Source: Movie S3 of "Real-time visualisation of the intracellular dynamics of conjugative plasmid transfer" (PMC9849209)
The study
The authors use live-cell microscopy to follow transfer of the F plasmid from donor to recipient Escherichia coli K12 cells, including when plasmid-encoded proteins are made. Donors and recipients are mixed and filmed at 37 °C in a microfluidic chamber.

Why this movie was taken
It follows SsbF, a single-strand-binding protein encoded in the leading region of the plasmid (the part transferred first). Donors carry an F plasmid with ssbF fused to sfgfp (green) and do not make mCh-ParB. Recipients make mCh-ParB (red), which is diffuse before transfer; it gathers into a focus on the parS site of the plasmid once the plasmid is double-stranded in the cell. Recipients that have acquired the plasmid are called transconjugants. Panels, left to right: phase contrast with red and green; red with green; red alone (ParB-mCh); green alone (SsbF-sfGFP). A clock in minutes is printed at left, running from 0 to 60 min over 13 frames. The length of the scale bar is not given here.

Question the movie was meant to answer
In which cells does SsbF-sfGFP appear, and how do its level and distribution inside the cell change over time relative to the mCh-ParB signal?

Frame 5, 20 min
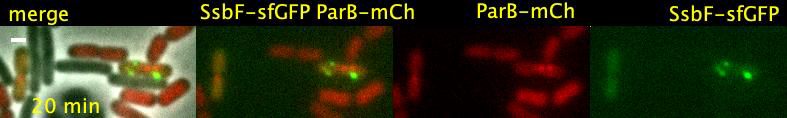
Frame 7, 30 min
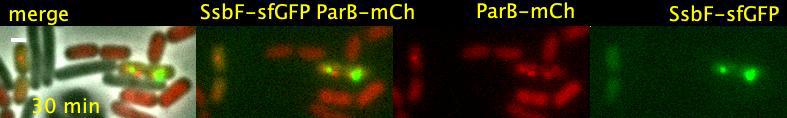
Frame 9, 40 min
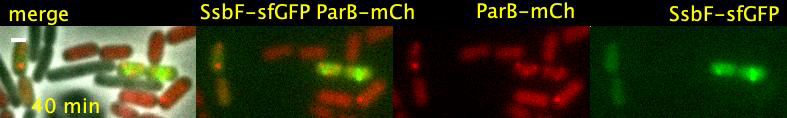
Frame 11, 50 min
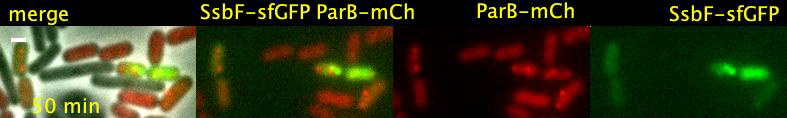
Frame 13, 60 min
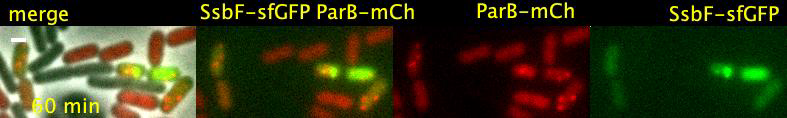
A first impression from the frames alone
Sister cells sharing the same inherited SsbF: only the one with visible plasmid condenses it and makes more. Seen: both daughters receive diffuse SsbF. The upper keeps mCh-ParB foci, condenses SsbF at 35 min and then holds or raises its level. The lower has no clear ParB focus from 25 to 60 min, never clusters SsbF and slowly dims as it grows. Inference: SsbF protein was inherited without plasmid, leaving a phenotypic transconjugant that lacks the DNA, and clustering needs plasmid DNA. A plasmid-free cell carrying leading-region proteins such as anti-SOS or anti-restriction factors could respond differently to a later transfer.

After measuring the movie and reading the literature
One daughter keeps plasmid's protein, apparently no plasmid
In one bacterium that had just received a plasmid, only one daughter cell shows the plasmid marker and later gains more of the plasmid's SsbF protein, while the other inherited some SsbF but shows no plasmid marker and no gain; that it truly lacks the plasmid was not tested.

Whether the lower daughter truly lacks the plasmid cannot be tested here: there is no Z-stack, second DNA marker or plating. What can be tested is whether it shows a focus and whether its SsbF rises.

When F enters a cell it must become double-stranded, be copied, and reach both daughters. In this movie one recipient seems to have divided too early. The left-edge cell is also Movie S1's SsbF panel, offset by 35 min. Its ParB focus appeared 5 min before this movie starts, and diffuse SsbF-sfGFP followed. One focus is clear to 10 min; at 15-20 min it is weaker, with other low bumps, so an early duplication is not fully excluded.

After division the upper daughter has foci in 8 of 8 frames (score 0.41-0.99). The lower has none in 8 of 8 (0.17-0.24; neighbours 0.23 on average). A synthetic spot of half the cell median would be caught; a quarter would not. A looser mask gave higher lower-cell values at 25 and 30 min.

Both inherited diffuse SsbF. In the lower, concentration fell 23% as area grew 26%; its total was flat by segmentation or down 26% in a fixed box. In the upper, the total was flat to 35 min; then SsbF gathered into one unsaturated cluster, ParB foci went from one to two, and the total stepped up about 35% by 45 min.

So the observation holds for 1 of 1 SsbF pair, and a plasmid-free lower cell is likely, about 80%. A YgeA lineage in S1 also has a green daughter without foci (0.20-0.30, sister lineage 0.31-0.90). It does not repeat the synthesis difference: both sides dim alike, and the focus-free side first rose. By eye 2 of 7 scoreable divided lineages show a focus-free green daughter, 5 do not, and 4 could not be scored.

The mechanism is open. SsbF can form foci without F, so clustering need not require plasmid DNA. The upper cell's step comes 40-45 min after conversion, past the 25-35 min when production normally stops. Late replication fits Fig. S7e; a second DNA transfer fits the 40% repeat rate.

The paper gives first duplication at 10.4 +/- 4.7 min and keeps daughters in its averages. I found no focus-free daughter in the parts read or in Figs 2, 3, S5 and S7; Figs 1, 4 and 5 were not opened. Loss of mini-F has been imaged in established lines. What remains new is loss at a first division with leading protein left behind, in two lineages at most. Counting first divisions with Z-stacks and a second marker would settle it.

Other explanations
1. Dim or out-of-plane focus in the lower daughter. For: one plane; a 0.25x spot would be missed; faint extra bumps in the mother at 15-20 min. Against: 8 of 8 frames, sister foci visible throughout. About 15%.
2. Plasmid present but ParB depleted or parS lost. Against: red totals are similar (39.0k lower, 43.4k upper at 60 min). About 3%.
3. Bleaching dims the lower cell. Against: the sister gains in the same frames. It may explain part of the fixed-box fall; as the whole cause about 5%.
4. Upper cell's step in SsbF: (a) late replication of the resident plasmid, in line with SsbF foci at 93% of first duplications; (b) a second ssDNA transfer: the step comes 40-45 min after focus appearance while production normally ends at 25-35 min, 40% of transconjugants receive more ssDNA, donors lie alongside. Neither tested (no Ssb-Ypet here; 5 min frames). About 50:50. Under (b) the sisters differ because one was mated again, not because one kept a plasmid that makes SsbF.

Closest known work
Nearest opened paper: PMC10899753 (opened, selected passages). Live imaging of mini-F loss, scored as disappearance of SopB-mNeongreen foci, with the focus-free cells followed over time. Same: focus-free segregants of an F-derived plasmid in single cells. Differs: established mini-F or forced curing. Left as new: loss at the first division of a fresh transconjugant, with a leading-region protein left in the focus-free daughter.
PMC9849209 (source, opened): same data, no focus-free daughter found in the parts read.
PMC9956884 (opened, selected passages): ICEBs1 integrates several generations after transfer; an ICE in Bacillus, and no inherited leading protein in the passages read.
PMC10085688 (opened, selected passages): ParB-pMT1 and Ssb imaging of pESBL conjugation; no daughter fates in the passages read.
PMC8406263 and PMC11541004 (abstracts only, not opened): protein translocation of SSB and PsiB; anti-defence genes in leading regions.

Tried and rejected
Display saturation as cause of the cluster or step: rejected (max 252, total conserved). S1's SsbF panel as a replicate: rejected, same cell. Looser red masks of a check replaced by per-daughter masks with synthetic spots; they had given the lower cell 0.76 and 0.87 at 25 and 30 min. YgeA as a repeat of 'only the plasmid-bearing sister makes more': rejected, both sides dim alike and the focus-free side first rose. YfjB sister without a clear focus: not counted, it has its own weak green spots. Two high scores in a never-green recipient (0.42, 0.48) not followed up. Constant production in the upper cell: rejected, the gain is a step at 35-45 min.

